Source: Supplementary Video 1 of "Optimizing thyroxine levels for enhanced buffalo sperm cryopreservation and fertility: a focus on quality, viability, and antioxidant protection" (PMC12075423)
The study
The authors add different amounts of thyroxine (T4) to the Tris-egg yolk extender used to dilute and freeze pooled semen from Italian buffalo bulls, and test sperm quality after equilibration (4 h at 4 °C) and after freezing and thawing. The main experiment compares 0 (control), 0.25, 0.5, 0.75 and 1 µg/dL.

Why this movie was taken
It is one of five example movies of sperm motility, one per dose; this one is labelled 0.5 (taken as 0.5 µg/dL T4). Semen was diluted to 80 million sperm/mL; for motility analysis, 5 µL was placed in a Makler chamber at 37 °C and fields were recorded for computer-assisted analysis. A single panel of transmitted light is shown, with no fluorescent marker; no stain is mentioned for the motility assay. The caption does not say whether the sample is equilibrated or frozen-thawed. The paper does not identify the larger round bodies in the field. Magnification, frame interval and scale are not given; there are 174 frames and no printed clock.

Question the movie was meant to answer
How do the sperm in this sample move, and what share of them are moving?

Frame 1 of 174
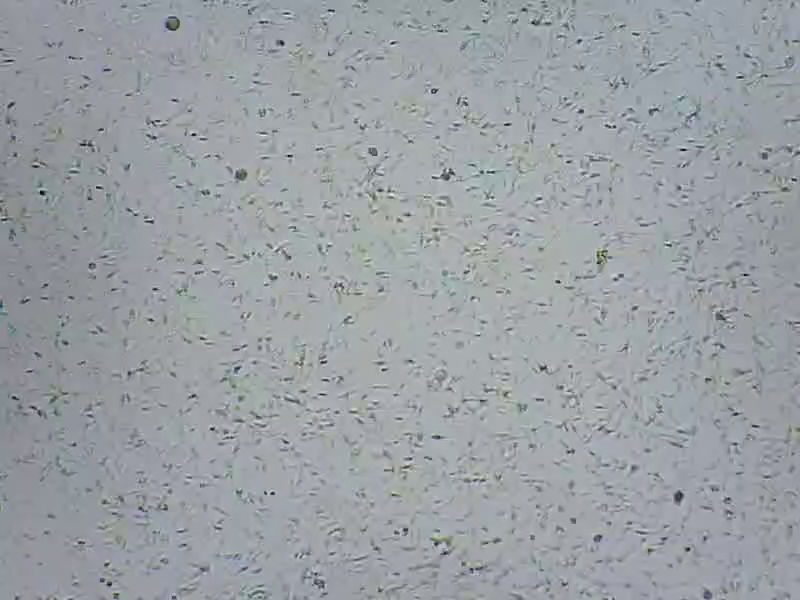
Bull buffalo sperm are suspended in diluted semen extender, each a self-contained swimming cell: a flattened head packed with condensed DNA, a midpiece wrapped in mitochondria, and a flagellum. Dynein motors slide the flagellar microtubules, using ATP from mitochondria and glycolysis, and the resulting bending waves push the cell forward. Cooling and freezing can damage the membranes and mitochondria this depends on; egg-yolk lipoproteins help protect the membranes. The experiment asks whether thyroxine, here probably 0.5 µg/dL, changes how well the cells keep swimming. Because mature sperm transcribe almost nothing, any effect would probably act on mitochondria, membranes or signalling rather than through new gene expression.

At this moment the sperm form a dense, well-dispersed population, with many hundreds of small elongated heads lying mostly singly and only a few small clusters, so widespread head-to-head agglutination is not evident. Many heads lie roughly along a common axis, which could reflect fluid drift or shared swimming direction. Tails are barely resolved. The larger round bodies among them may be yolk globules or non-sperm cells; the image cannot decide. A single frame cannot separate swimming from immotile sperm. The next frames must show whether individual heads move relative to stationary neighbours and these round bodies.

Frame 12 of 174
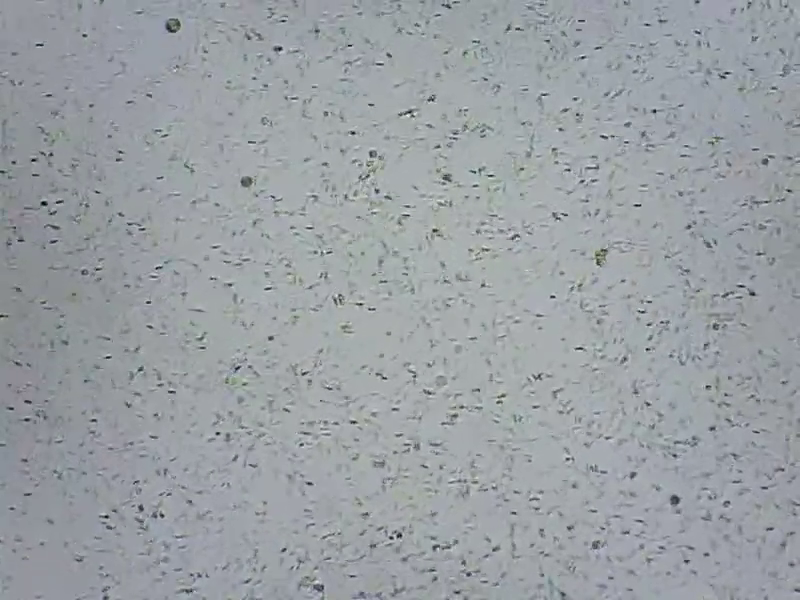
Most of the sperm heads that can be followed are being carried together, not swimming apart. They slide down the field by roughly one head length over this interval and keep their spacing, and about four in ten of the heads visible at its start can still be followed at its end. The pattern therefore changes largely because this whole layer drifts while individual heads fade in and out. The heads outrun the round bodies, which creep only a little and not all in the same direction, and the small clump right of centre hardly moves. Cells lying in mid-depth, where flow is faster than beside the glass, would behave this way.

A smaller set of marks, roughly one in six, lasts only a frame or two. Some may be sperm driven quickly by dynein-powered flagella, but flattened heads turning edge-on, changing focus or compression would look the same. Active swimming is therefore plausible but not established here. Neither the motile nor the progressive share can be read, and one dose alone cannot show a thyroxine effect.

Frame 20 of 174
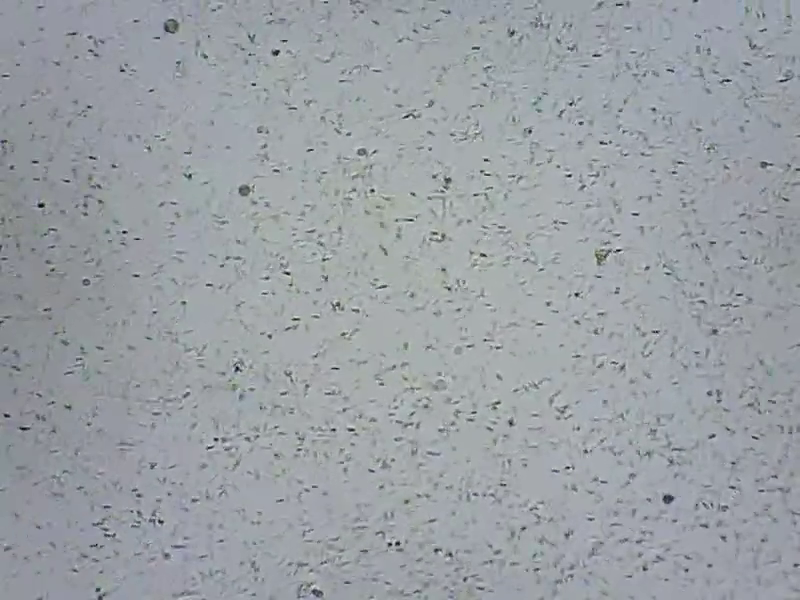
The sperm layer keeps drifting as a whole: the heads that can be followed move down the field by somewhat less than a head length, and about four in ten persist through the interval. Such cells are being carried without visible progress of their own, whether dead, beating in place or stuck together; unresolved tails prevent a choice. The close pair near the lower edge and a small group toward the lower left are clear examples. Other marks come and go within a frame or two, which could be swimmers, turning heads or compression, so flagellar power cannot be judged from turnover alone.

The round bodies creep in different directions, some sideways and some downward in the field, while the clump right of centre stays put, probably attached to the glass. The heads move farther than most of these bodies, which fits flow that varies with depth and place better than uniform drift. Rows of parallel marks may be neighbouring heads or compression afterimages of one moving head, so counting them could mislead, and the motile share remains unmeasured.

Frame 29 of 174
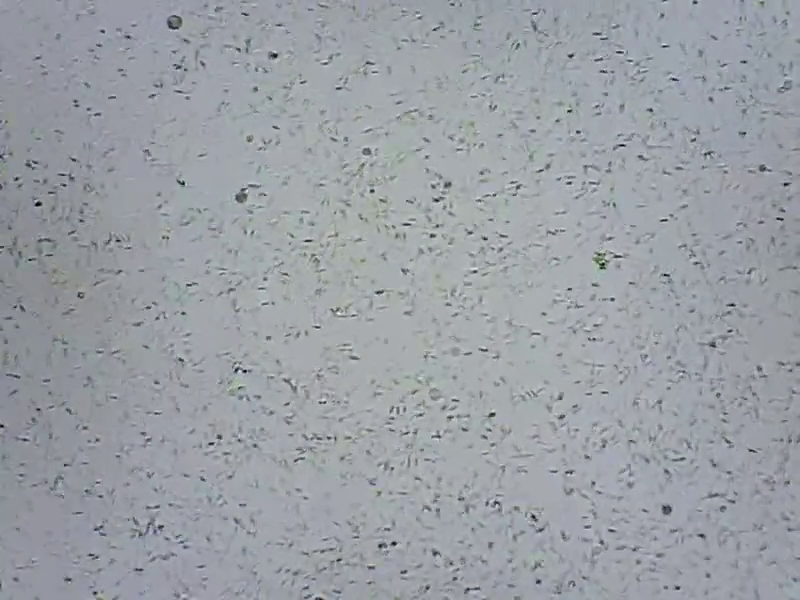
At least one sperm is now probably swimming: above the left-of-centre round body, a dark head travels sideways about two head lengths in six frames, across the mainly downward drift. Movement in a direction the fluid is not taking its neighbours points to a beating flagellum, and so to dynein with usable ATP. Most heads that can be followed do not do this; they are carried down together by a little under one head length, keeping their places.

The large round body toward the lower right creeps steadily down the field, while one near the upper left edges the other way and the clump moves only slightly. These bodies report slow, uneven currents.

One row of side-by-side heads persists through the whole interval and moves with this drift. This favours several real cells carried passively, probably immotile or stuck together, and weakens my afterimage explanation for that row. The close pair near the lower edge also remains. Non-progressive cells are therefore common among the heads that can be followed, but crowding prevents a count of swimmers.

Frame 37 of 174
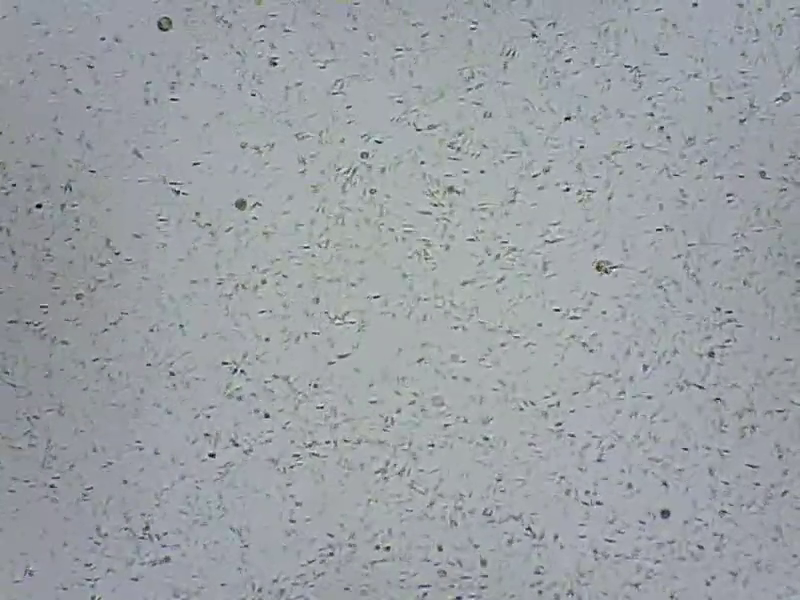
The sperm population is still moving mostly with the fluid: about four in ten heads can be followed throughout, sliding down the field by about a head length in step with one another. Briefer marks among them may include swimmers, but no change in vigour can be judged from them.

The clump right of centre now moves down the field nearly as far as the heads, so my earlier reading that it was attached to the glass is probably wrong. A short dark projection stays on its side throughout; this could be a sperm stuck to it, though debris is equally possible.

The side-by-side row moves down with the clump, and the close pair near the lower edge also creeps along. That supports passive transport of non-progressive cells, although it cannot tell dead cells from live ones without effective beating. The round body at the upper left instead moves mainly sideways, so the slow current remains uneven. Crowding still prevents a motile count.

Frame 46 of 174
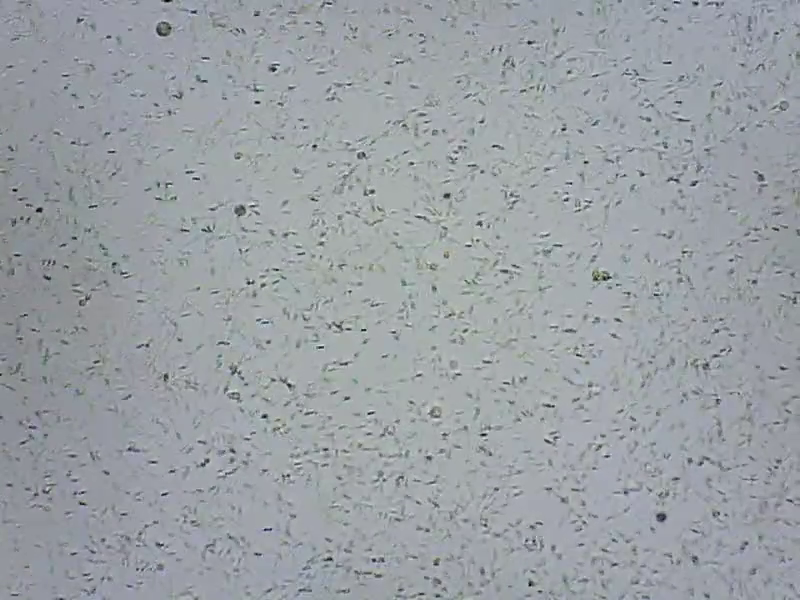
The fluid now carries sperm and inert material coherently. The heads that can be followed move down the field by about one head length, the same distance as the clump, and the upper-left round body, which had been moving sideways, now heads down as well. Sperm that keep pace with an inert clump are not visibly propelling themselves, and more than four in ten heads do so across the whole interval. The flow is still uneven, as the clump moves roughly twice as far as the upper-left body.

The close pair near the lower edge keeps its spacing and moves down about as far as the clump, which fits cells carried along without effective propulsion. Marks that last only a frame or two could include flagellum-driven swimmers, but cannot be told from turning heads. The abrupt redrawing in the last frame is probably exaggerated by a compression refresh and does not show a burst of activity.

The clump's projection becomes shorter and fainter; a stuck sperm could have turned, but clump rotation or focus would look the same.

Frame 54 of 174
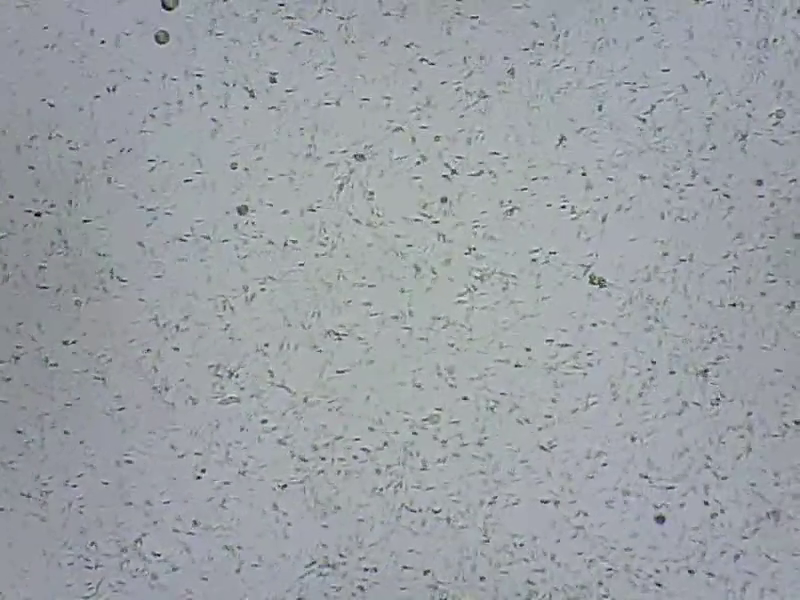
Most sperm that can be followed still ride the current: they move down the field together by about a head length, somewhat farther than the clump and clearly farther than the large lower-right body. The remaining marks come and go too quickly to say whether flagella or turning heads cause them.

Passive drift still runs mainly down the field, and a second round body is entering beside the upper-left one. That upper-left body now moves at least as far as the clump, reversing their earlier ranking, while a round body left of centre hardly shifts although a smaller one just above it moves clearly. Different depths in the shallow chamber, glass contact or stirring by flagella could explain this.

The clump tilts, and a dark projection now shows on its upper side. This favours rotation over loss of a cell, but still does not identify a sperm.

Below the clump, two heads keep their spacing for several frames as they drift, so they are probably real non-progressive cells. A third mark appears between them only briefly, making a short row; it may be a passing swimmer or an afterimage.

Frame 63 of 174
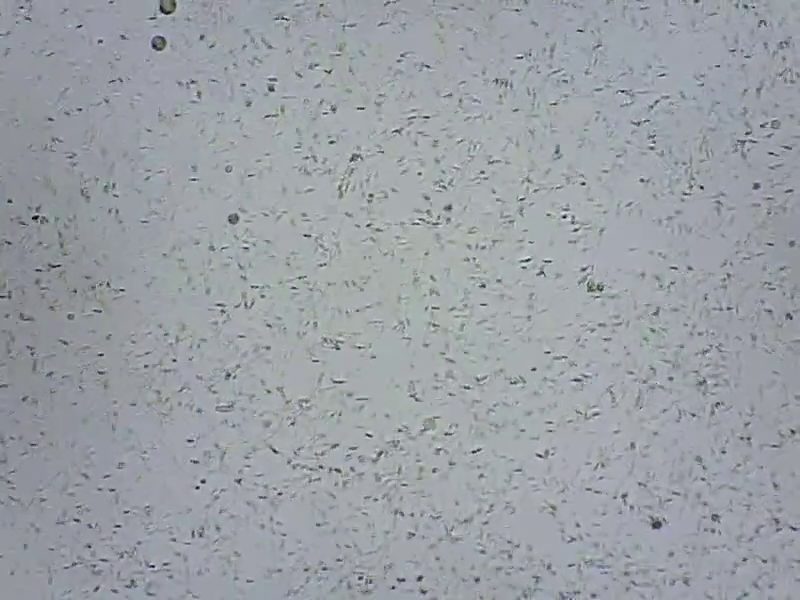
A few sperm probably swim while most of those that can be followed drift. To the lower left of the centre, one head advances about one and a half head lengths toward the centre in the last five frames, against the slight leftward drift, as a beating flagellum would drive it. Four in ten heads instead persist through the interval and are carried down together by about a head length.

The round body left of centre, which hardly shifted before, now moves down and sideways at least as far as the clump, so lasting attachment to the glass is unlikely. A body nearer the centre also moves down but sideways the opposite way. Weak bulk drift thus carries most inert material down the field, with local differences that probably reflect depth or stirring by flagella.

A compact group of heads just below centre and a tight pair of dark bodies toward the lower left keep their arrangement and move with this drift. If these are sperm, they are not progressing, whether dead, stuck together or beating ineffectively. The share of swimmers still cannot be counted.

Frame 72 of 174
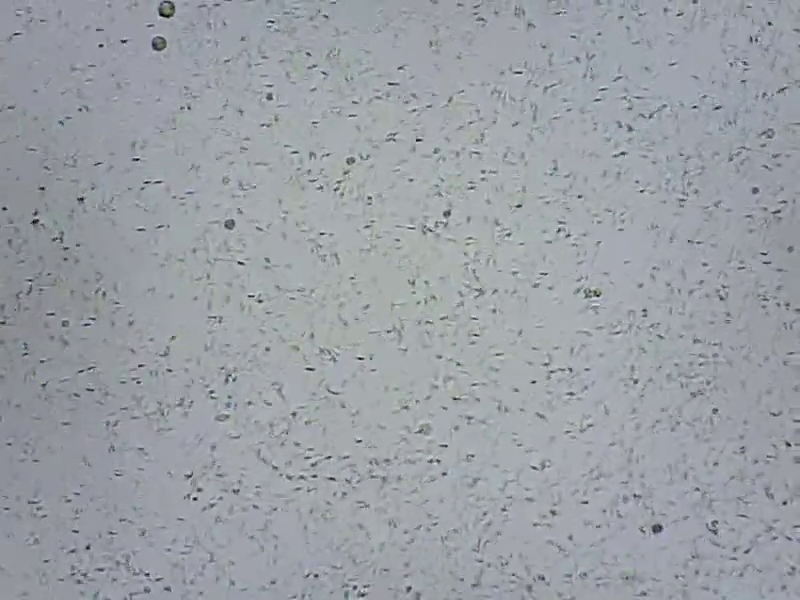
The sperm layer continues to be carried down the field by about one head length, faster than the clump and about twice as far as the large lower-right body, with nearly four in ten heads followable throughout. Above the centre, one head probably swims: near the end of the interval it moves sideways toward the right edge by over a head length while its neighbours drift down. Active flagella are therefore likely in a few cells, but they are not what moves most heads.

Passive drift is still mainly downward but uneven. The upper-left body has almost stopped, its new neighbour creeps down, and a small pale body above the left-of-centre one moves about twice as far as the clump. Bodies at different depths, where flow near the glass is slower, probably explain this better than local stirring alone.

The compact group below centre and the tight dark pair toward the lower left again hold together as they drift, supporting lack of progression without showing whether these cells are dead. The lower-right body briefly looks tapered, then round again; a passing sperm head or a slight rotation could do this. The motile share remains uncounted.

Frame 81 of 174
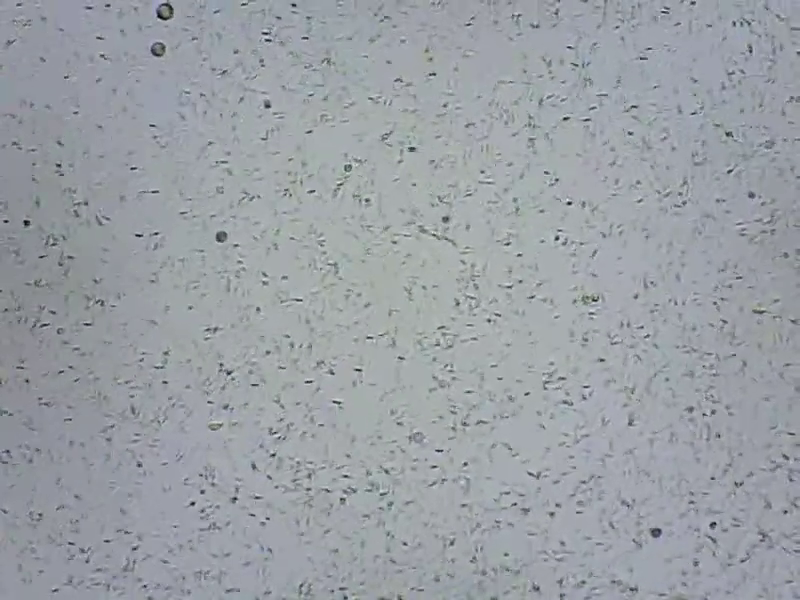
The passive drift has become more coherent, and the sperm go with it: the heads that can be followed move down and slightly toward the left edge by about one head length, while the clump moves little more than half as far. Nearly four in ten heads last the whole interval on this path, so shared transport, not swimming, is the main motion. Brief marks may still include swimmers.

Most round bodies move the same way. The left-of-centre body travels about twice as far as the clump, and the upper-left body has resumed its descent, so its recent pause was not lasting attachment. Different depths or a lateral flow gradient would fit.

Beside the lower-right body, a hook-shaped object stays nearly in place and becomes a compact dark spot. It could be a sperm with a bent or coiled tail, turning or beating without progress, but debris rotating or changing focus would look similar. An oblique thread above centre also persists; aligned sperm, a visible tail or a fibre are all possible. The motile share remains uncounted.

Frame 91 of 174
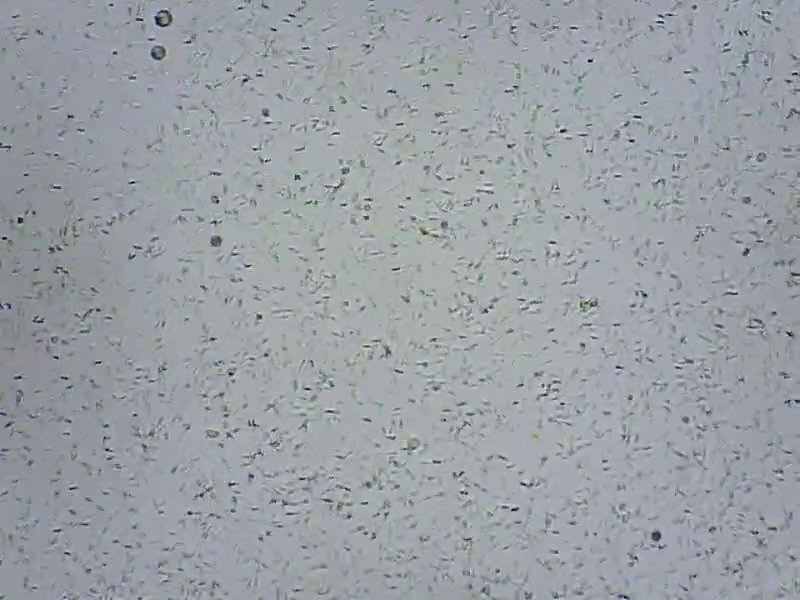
The sperm heads drift on together, moving about one head length down and toward the left edge, roughly twice as far as the clump. More than a third can be followed through the whole interval; the rest fade, turn or leave, and some may swim. The sharper picture in the last frame is probably a compression refresh, so it is no sign of new activity.

The inert bodies still drift down and slightly toward the left edge, but at different speeds. A pale round body near the right edge travels more than twice as far as the clump, while the darker one just below it keeps pace with the clump. Neighbours moving so differently fit bodies at different depths in a flow that is slower near the glass.

The oblique thread above centre shortens to a compact, dark stub. A fibre tilting out of the focal plane or aligned sperm separating could do this. The dark spot beside the lower-right body soon fades, which weakens my reading of it as one non-progressive sperm; a swimmer leaving or a focus change is equally possible. The motile share remains uncounted.

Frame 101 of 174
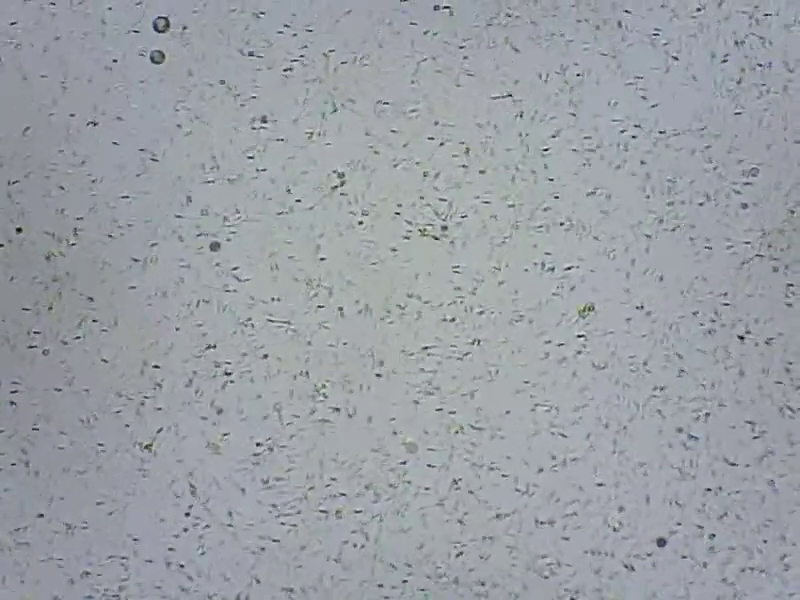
The sperm continue to be carried as a layer: the heads that can be followed move down and toward the left edge by about a head length, about twice as far as the clump. Over a third persist through the interval without visible progress of their own. Whether any cells are slowly failing cannot be told, because individual swimmers are not resolved well enough to compare.

A bent row of heads to the left of the large lower-right body keeps its arrangement and shifts only slightly, like inert material. These cells could be dead, stuck together or beating without effect. A dark spot beside that body also keeps its spacing as both drift, but it could be debris.

Most round bodies still drift down and slightly toward the left edge, yet the lower-right body edges the other way, while a smaller one above it moves left about twice as far. Depth differences alone would mainly change speed, so local currents, perhaps stirred by flagella, probably contribute more than I recently allowed. The motile share remains uncounted.

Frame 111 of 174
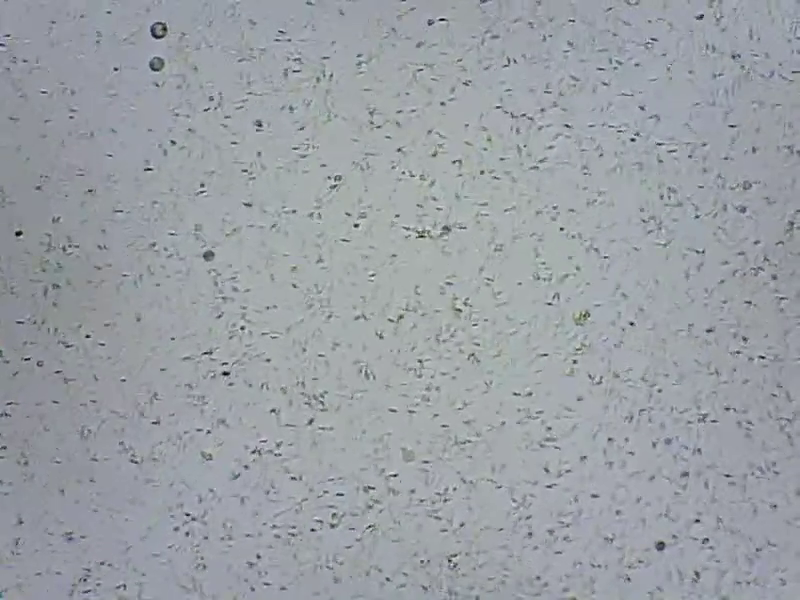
The sperm are still moving mainly with the current, about one head length down and toward the left edge, a little farther than the clump. Over a third of heads can be followed throughout on this shared path, so much of the changing pattern is transport. Briefer marks may include swimmers.

Near the centre, a fan of heads or threads lying above a small dark group thins out, leaving mainly the group and its neighbouring round body. Sperm that had gathered there may have swum away, though a focus change or fading afterimages could look the same. A dark body beside the clump persists and drifts down about twice as far as the clump. It could be a non-progressive sperm carried at a different depth, but its identity is uncertain.

The lower-right body no longer edges against the drift and moves slightly down, so its reversal was temporary, consistent with local stirring. The dark spot beside it moves farther and narrows the gap, which weakens the idea that the two are attached. The motile share remains uncounted.

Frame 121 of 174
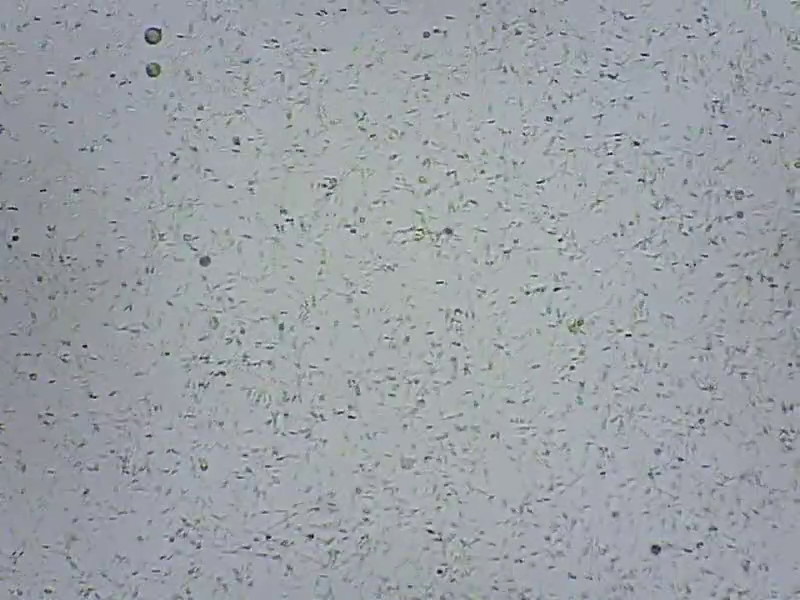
The sperm layer keeps moving down and toward the left edge by a little over a head length, slightly ahead of the clump, and nearly four in ten heads can be followed all the way. The cells that can be tracked are therefore mostly carried; any swimmers lie among the marks that appear and vanish quickly.

Close below the clump, a V-shaped pair of marks holds its form through most of the interval while drifting slightly down and toward the left edge, then becomes indistinct. It is probably a pair of non-progressive sperm, though one bent cell is possible. The final frame sharpens abruptly, probably a compression refresh, so losing the pair there does not show that it swam off.

The flow is strongly uneven. A small round body above the left-of-centre one travels steadily more than twice as far as the clump, whereas the dark group near the centre and its neighbouring round body hardly move. Those two may be touching the glass or lying in slow fluid beside it, but earlier pauses proved temporary. The motile share remains uncounted.

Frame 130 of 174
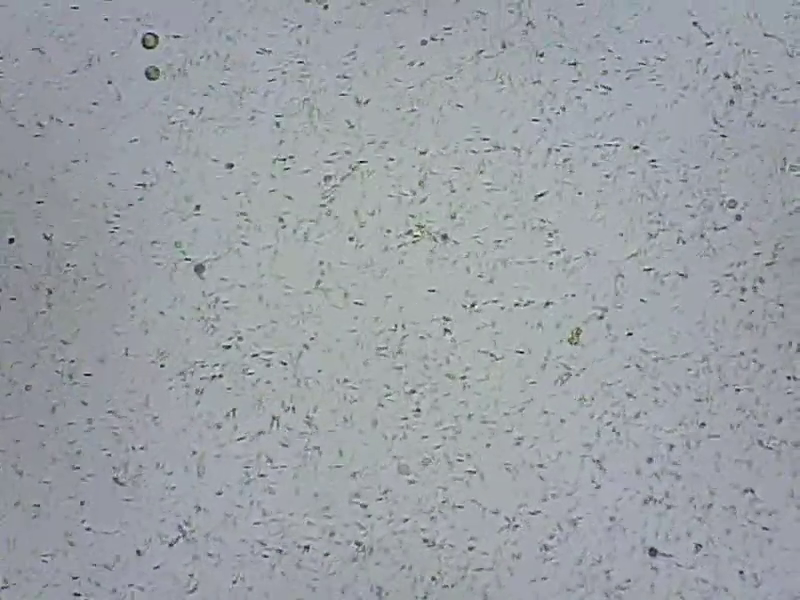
The sperm and the clump now travel together: the heads that can be followed move down and toward the left edge by about one head length, the same distance as the clump. Heads that match an inert mass so closely show no propulsion of their own, although brief marks among them could still be swimmers.

A dark body just beside the clump stays almost exactly in place while the clump and neighbouring heads move past it. If it is the same body that earlier drifted faster than the clump, it may have touched down on the glass; a different sperm holding its place against the flow would look alike. Another dark head, well above the clump, persists throughout and shifts only with the slow drift, so it is probably a non-progressive cell.

The central group still hardly moves, but its neighbouring round body creeps down, so at least that body is probably not fixed to the glass. The small body above the left-of-centre one again travels more than twice as far as the clump, which continues to fit flow that varies with depth. The motile share remains uncounted.

